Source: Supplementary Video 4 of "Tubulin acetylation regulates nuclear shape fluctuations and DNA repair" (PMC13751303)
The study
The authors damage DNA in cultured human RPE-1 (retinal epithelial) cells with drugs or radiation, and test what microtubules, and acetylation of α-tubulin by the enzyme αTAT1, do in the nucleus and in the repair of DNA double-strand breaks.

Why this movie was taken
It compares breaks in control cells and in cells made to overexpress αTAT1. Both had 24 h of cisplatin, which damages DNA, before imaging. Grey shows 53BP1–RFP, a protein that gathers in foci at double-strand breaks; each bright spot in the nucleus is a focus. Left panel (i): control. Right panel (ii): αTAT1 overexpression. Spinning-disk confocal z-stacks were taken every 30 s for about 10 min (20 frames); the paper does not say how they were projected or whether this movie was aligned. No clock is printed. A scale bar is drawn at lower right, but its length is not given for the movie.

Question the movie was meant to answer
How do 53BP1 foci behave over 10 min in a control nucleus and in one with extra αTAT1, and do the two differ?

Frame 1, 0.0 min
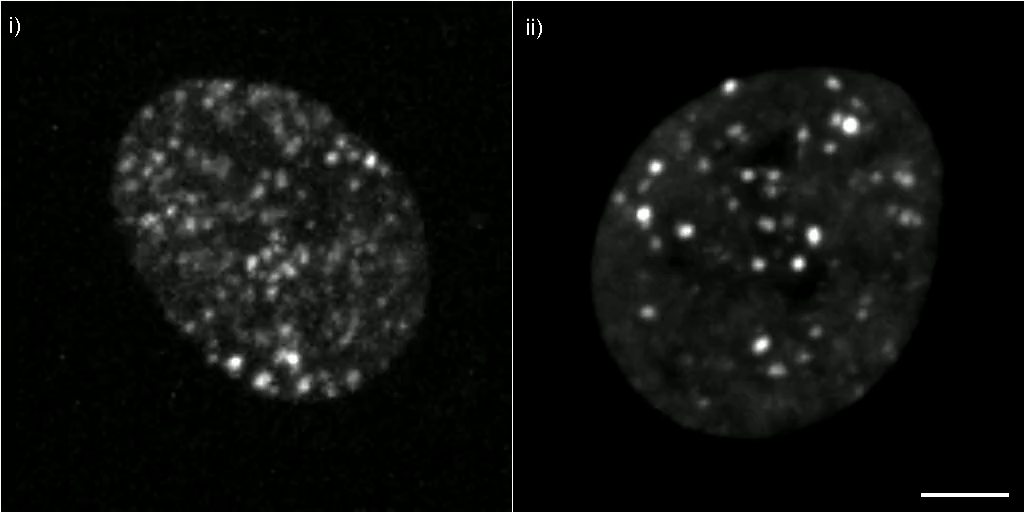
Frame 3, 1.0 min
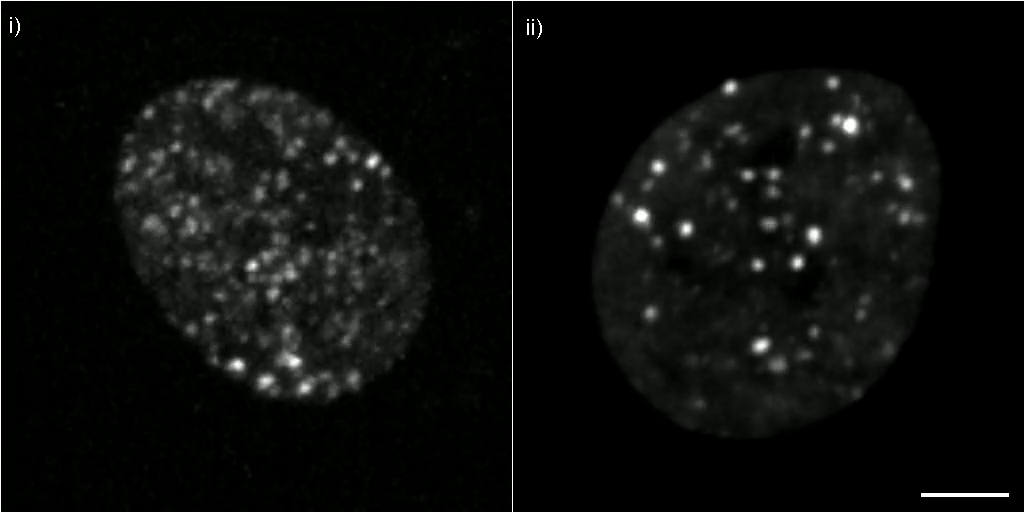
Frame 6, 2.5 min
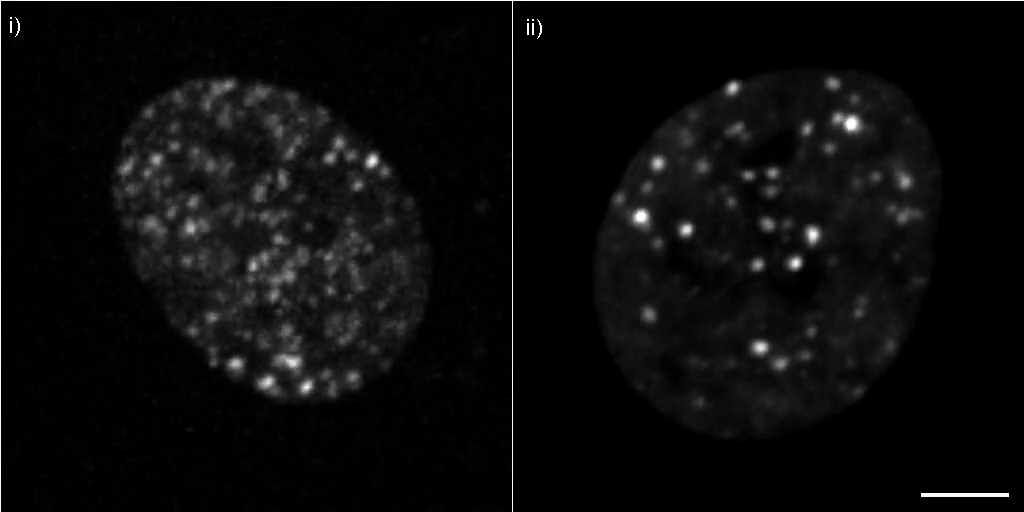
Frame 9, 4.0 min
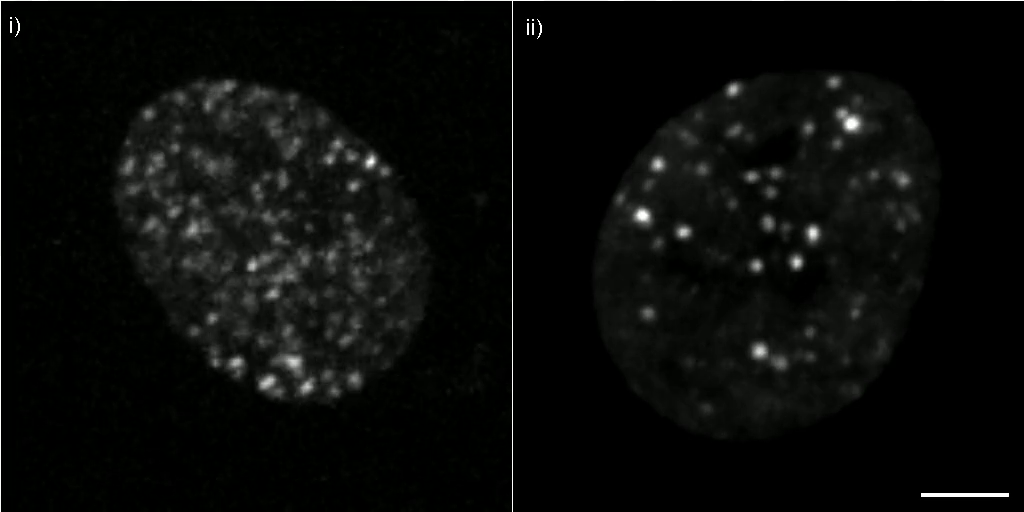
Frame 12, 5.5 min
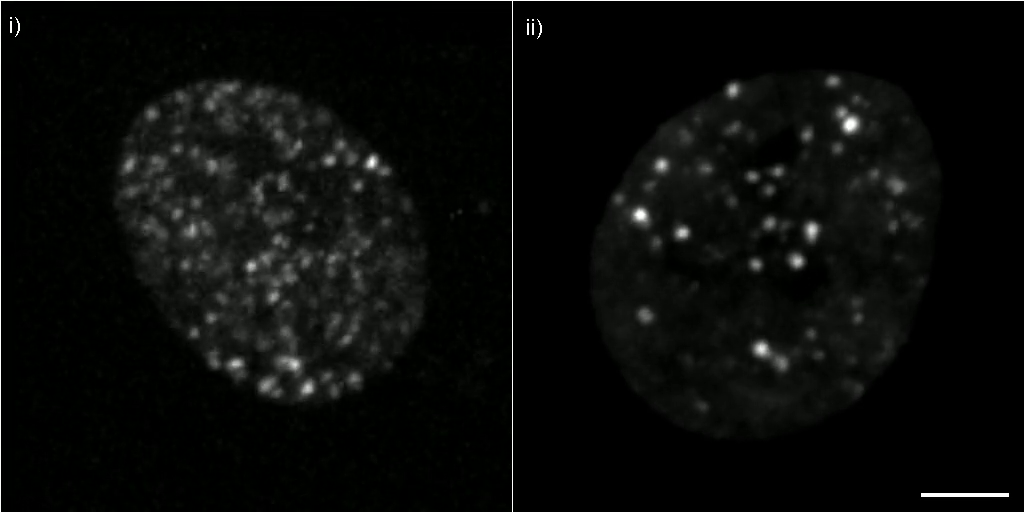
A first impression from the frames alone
Three distant repair domains rearrange in the same 30 s interval, then hold their new arrangement. Seen: between 3.0 and 3.5 min the companion swings around the brightest focus, the lateral row opens, and a central focus that had been elongated across the nucleus becomes rounder. The companion then keeps about the same bearing to 9.5 min, so this looks like a step more than continuous jiggling. The notes describe the first two changes but not their shared timing. Inference: one mechanical event, such as an envelope push or cytoskeletal slip, could pass through the chromatin and move only loosely held segments. A refocus or depth jump between z-stacks could produce the same synchrony. The match in time was judged by eye and may be chance.

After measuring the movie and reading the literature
Two DNA-break clusters shift together, perhaps by chance
In one nucleus, two of three named clusters of DNA-break markers shift within the same half minute, but the third does not and the markers as a whole do not step together more than chance allows.

53BP1 foci mark damaged chromatin, which wobbles locally. The first reader saw three distant groups rearrange together between 3.0 and 3.5 min in the nucleus with extra αTAT1, and suggested one mechanical event. Two tests of shared timing came out against that claim, and raw stacks, envelope images and a second such nucleus are unavailable.

Two of the three changes are in the pixels, in one nucleus. The companion of the brightest focus swings 22 degrees, its largest step, and nearly holds until frame 17. The lateral row opens in the same interval, aspect ratio 1.78 to 1.34, but goes on drifting. The central focus does not round up then: 1.20 before and after.

The interval is unusual at image level: change is 1.52 times the median, the largest of 19. Yet foci do not detectably share it. Seven of 58 or eight of 50 make their largest step there (p 0.50, 0.08), mean step rank is ordinary, and neighbouring vectors are uncorrelated. Among close pairs, 7 of 48 or 7 of 38 rearrange there, the most of any boundary, but within chance (p 0.44, 0.15). Sensitivity limits this: injected steps of 6 px were found about 90% of the time for ten foci and never for five. A small local event stays possible.

A lost frame was tempting: this file has 20 frames and the other five opened have 21, and deleting a frame elsewhere reproduces the image change. But a deleted frame should raise most foci's step ranks to about 0.60; the observed 0.52-0.53 is as low in none or 7% of decoys. Refocus is not seen in sharpness, although brightness scatter is second highest at that interval.

Shared motion can be detected in these data: in Video 3 ii, 8 h after irradiation, foci across the nucleus shift in single intervals (rank test p 0.0003, 19 tracks). That is 1 panel of 10, from a different treatment, and does not repeat this event.

The paper reports that αTAT1 raises local sub-diffusive mobility and that damaged nuclei fluctuate. Its figure for this experiment could not be opened. Rare jumps amid confined motion are established for chromatin. Shared timing would be the new part, and it is not established. I commit to two ordinary local steps that coincide, about 68%; the cause is untested. An intact 21-frame stack with an envelope label, sampled every 1-5 s, would settle it.

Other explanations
1. Small local mechanical event moving a few weakly held foci, about 10%. For: two clusters do step together, with extra image change; outline moves inward 2-3 px at the image right. Against: outline change is not exceptional (p90 3.0 px; 5.5 at 10->11), does not correlate with image change in this nucleus (0.04), and dimming shrinks a threshold outline. Cannot be excluded: sensitivity is zero for 5 or fewer foci.
2. Lost or longer interval at 7->8, about 8% (lowered after). For: 20 frames here, 21 in the five other movies opened, while Methods give both 't = 20' and '21 frames'; deleting a frame elsewhere gives an image-change ratio of 1.54 +/- 0.28, matching 1.52. Against: deleting a frame elsewhere raises mean step rank to 0.60-0.61, against 0.52-0.53 observed, and 0% (58 tracks) or 7% (50 tracks) of decoys fall as low (the weaker median-step measure, 14% and 43%, does not separate them). Brightness decay does not double at 7->8; control panel ratio is only 1.13; 19->20 is raised too; the absent frame may be the last.
3. Refocus or axial jump, about 7%. Against: sharpness ratio flat at 0.020-0.021. Focus-brightness scatter is 0.109 at 7->8, second highest of 19 (range 0.070-0.114), which weakly favours it. A maximum projection can hide a small axial step; raw stacks needed.
4. Registration error, about 2%. Shift at 7->8 is 0.1 px and affine terms are below 0.01; pair bearing changes by 22 deg, which a rotation of about 0.1 deg cannot give.
Unassigned, about 5%.

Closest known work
PMC7481375 (opened, passages), nearest: review stating that chromatin shows confined random motion alternating with rare fast jumps and that ensemble MSD can mask directed episodes. Same: individual steps. Different: no co-timed steps of separate foci in one nucleus in the passages read. What would be left as new, shared timing, is not established here.
PMC13751303 (source, opened, passages): same foci, raised mobility and nuclear fluctuations; individual step times not described in passages read.
PMC11202905 (opened, passages): model of DSB subdiffusion with rare directed motion; cites coherent micron-scale chromatin motion.
PMC3961414 (opened, word search without match; abstract): small sub-micron DSB mobility in human cells.
PMC9225503 (abstract only): spatially coherent Pol II motion over about 1 µm.
PMC6028458 (abstract only): damage-induced nuclear microtubule filaments, directed motion.

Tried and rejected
Affine link-by-link residuals ranked 7->8 first at two thresholds but sixth when fainter foci were added. Fitted 'effective time' peaked at 7->8 in both panels (1.77, 2.17) but also at step 7 in complete Video 2 iii (1.79), so it is no evidence of a lost frame. The largest-step count test gave a nominal positive at another interval in Video 2 iii, siKIF5B (10 of 58 at 8->9, p 0.013), a condition in which the paper reports abolished movement; that count alone is thus weak evidence, including here. It was positive in Video 3 ii (p 0.037) but not in Video 3 i (p 0.99), whose image-change spike is therefore not shown to be shared foci movement. Outline tracking is affected by bleaching and failed for Video 3 iii (p90 up to 37 px). Rotation-fitted registration gave no output. Scale in microns was not derived.

